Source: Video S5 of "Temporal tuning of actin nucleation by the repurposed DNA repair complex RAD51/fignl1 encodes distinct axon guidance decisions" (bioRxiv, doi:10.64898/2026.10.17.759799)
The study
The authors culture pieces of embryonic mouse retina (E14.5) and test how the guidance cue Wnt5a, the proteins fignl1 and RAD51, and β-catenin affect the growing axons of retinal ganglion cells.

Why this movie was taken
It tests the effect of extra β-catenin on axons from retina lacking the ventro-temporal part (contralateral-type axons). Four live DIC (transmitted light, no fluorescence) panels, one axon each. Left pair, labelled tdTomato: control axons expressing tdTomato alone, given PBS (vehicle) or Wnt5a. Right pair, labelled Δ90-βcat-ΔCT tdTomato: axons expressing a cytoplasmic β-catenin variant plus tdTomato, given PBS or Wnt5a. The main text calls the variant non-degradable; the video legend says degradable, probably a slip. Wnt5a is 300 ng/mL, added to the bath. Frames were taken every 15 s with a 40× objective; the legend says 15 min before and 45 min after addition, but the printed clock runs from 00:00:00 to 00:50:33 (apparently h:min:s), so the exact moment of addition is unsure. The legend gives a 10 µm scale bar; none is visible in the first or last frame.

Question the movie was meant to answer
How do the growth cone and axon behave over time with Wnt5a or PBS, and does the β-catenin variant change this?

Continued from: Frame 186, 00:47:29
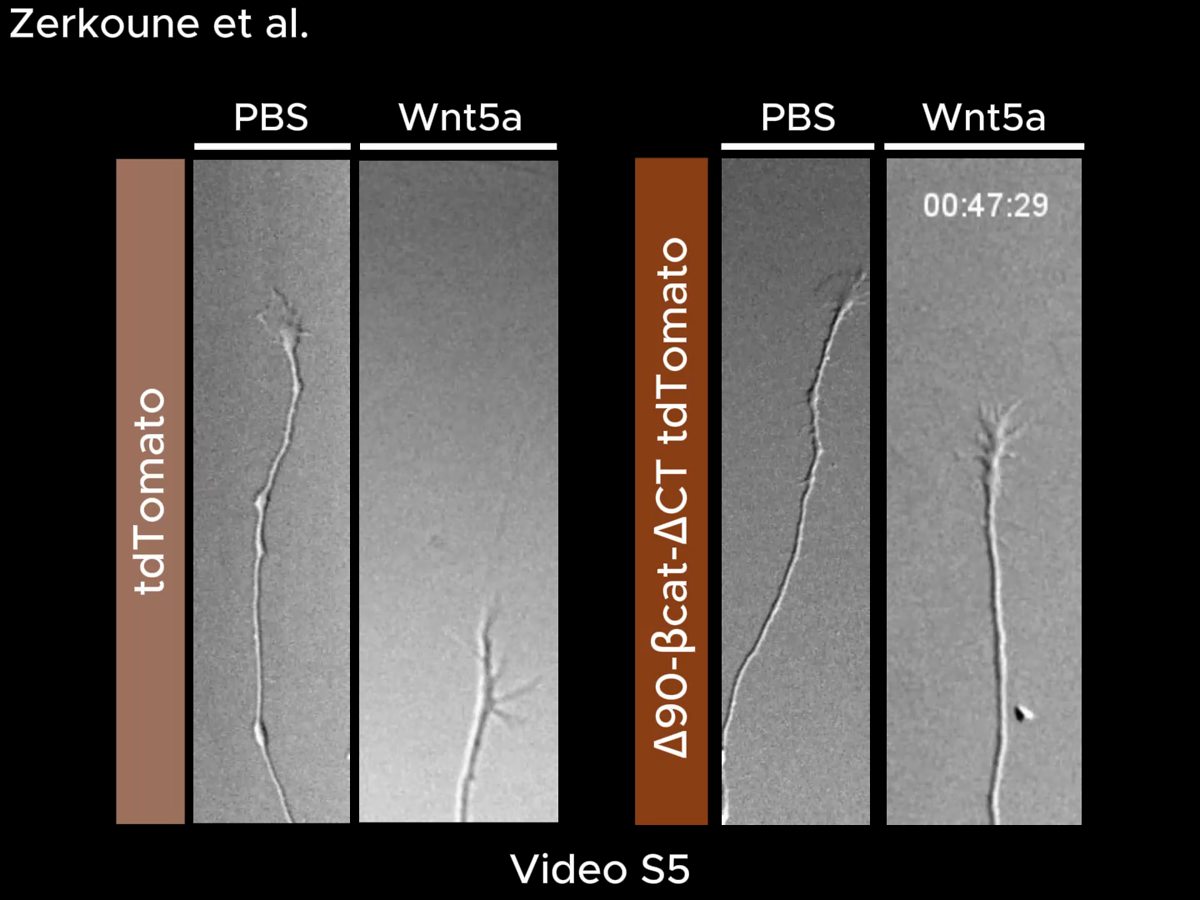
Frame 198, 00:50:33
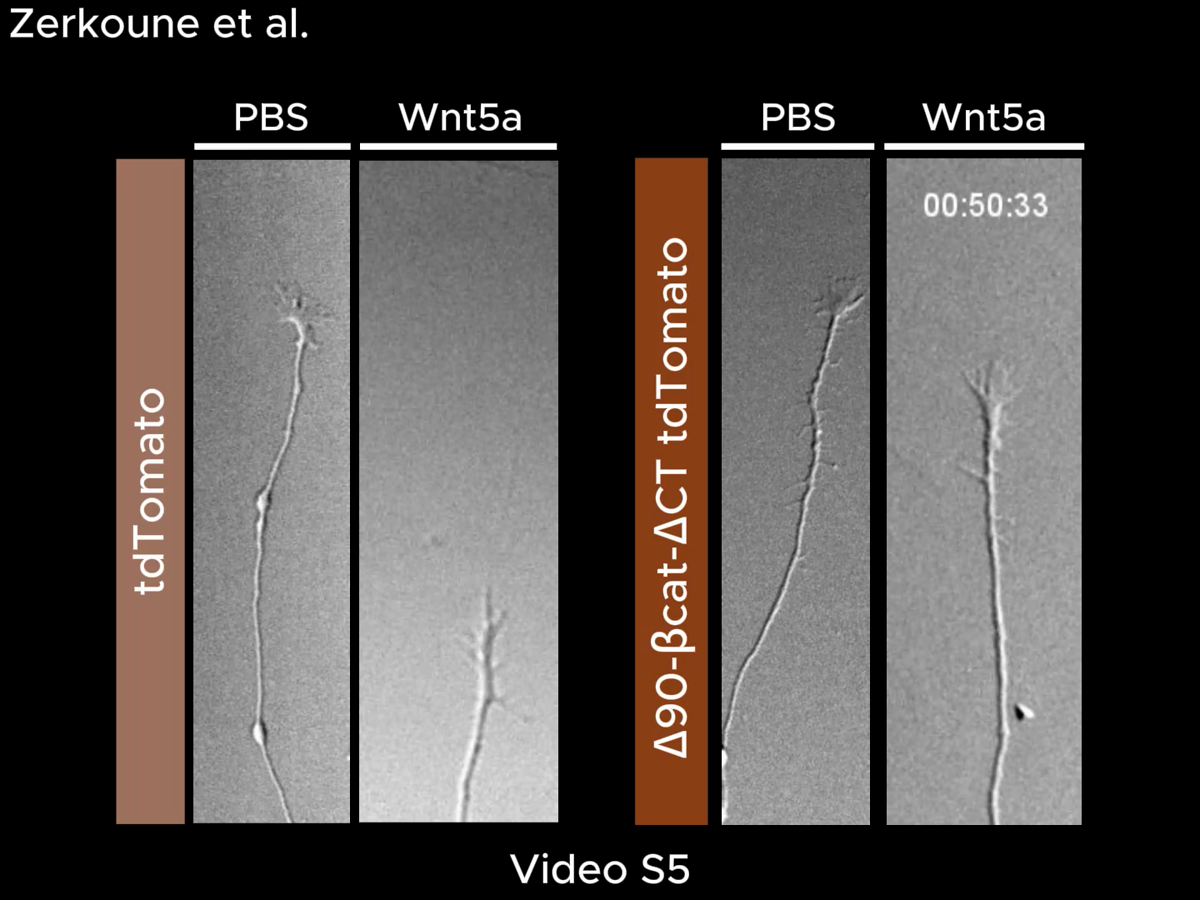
Both axons given Wnt5a are turning renewed edge activity into axon, so the recovery holds to the end of the movie. The control's slender process persists and thickens with little further gain, while the flank cluster left behind dwindles to a single spike. This supports new shaft, left open in my last note: microtubules and organelles have probably entered that process while actin protrusion fades behind it.

The variant given Wnt5a narrows and reaches forward, falls back into a fan, then forks. Its shaft clearly advances past the fixed debris only in the last half-minute or so, leaving side filopodia along the new neck.

The control PBS axon gains slightly as its cone spreads to both sides; the variant PBS axon mainly remodels, with side filopodia still lining its shaft. Overall, extra β-catenin did not prevent withdrawal after Wnt5a, but accompanied a shorter one and an earlier return: the variant has regained about two-thirds of its lost ground, the control about a fifth. That fits partial protection or earlier loss of sensitivity, but one axon per condition cannot establish either.

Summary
Retinal axons grow when actin protrusion at the growth cone is coupled to the substrate and, probably, microtubules fill the new shaft behind it. From 00:00 to about 14:40, all four axons repeatedly remodelled their cones and extended. Solutions were probably added just before 14:53 for the Wnt5a control and just before 15:08 for the others, where each recording changes abruptly. Both Wnt5a cones were compact in their first frame after that break; neither PBS cone was.

Both Wnt5a axons then retracted within about a minute. The control fell back far, fastest between about 16:25 and 19:45, leaving fine threads ahead; the variant withdrew little more than half as far. Actomyosin contraction probably overcame weakened adhesion. Both were still losing ground slowly at 28:14. The variant held its position by 34:39 and crept forward from about 36:00. The control splayed filopodia from about 35:30 but regained ground only from about 45:00. By 50:33 the variant had recovered about two-thirds of its lost ground, the control about a fifth, near its 28:14 position. Both PBS axons continued to extend, with pauses.

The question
The movie answers partly. Dynamics are clear: PBS axons remodel and advance (15:08, 28:14, 50:33), whereas Wnt5a axons compact and withdraw after probable addition (14:53 to 28:14), then recover. In the paper's Video S3, two other Wnt5a-treated axons also withdrew after about 15:00 while PBS axons grew, so the withdrawal is probably a Wnt5a response. The variant does not prevent or visibly delay retraction, but its axon loses less ground, resumes growth roughly ten minutes earlier and ends much nearer its starting point. This fits partial protection or earlier loss of sensitivity with extra β-catenin. One axon per condition and uncertain gaps at addition leave the β-catenin effect unproven. DIC also does not show expression levels.

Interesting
1. Wnt5a axons rebuild cones without a visible washout (about 34:39 to 50:33). Receptor desensitisation or ligand loss could explain this; hippocampal axons can resume growth with a retraction-inducing agonist still present (PMC4179426). Recovery is clear; its cause is unknown. Add fresh Wnt5a after recovery, and test the used medium on naive axons.

2. The control's rear shaft swelling moves back only about a third as far as its tip at first (15:08 to 21:49), then nearly as far (21:49 to 28:14). Shortening may therefore start near the cone and later involve the axon farther back. Confidence is moderate, since swellings can also carry moving cargo. Track docked mitochondria and substrate beads, with and without blebbistatin, a myosin II inhibitor.

3. Both variant shafts carry side filopodia at 50:33, while the control PBS shaft is mostly smooth. Extra β-catenin might stabilise filopodia through cadherin or actin, or favour branching. Confidence is low, because the control Wnt5a axon also carries side filopodia near its tip then. Count their number and lifetime blind across many axons, including a variant unable to bind cadherin.

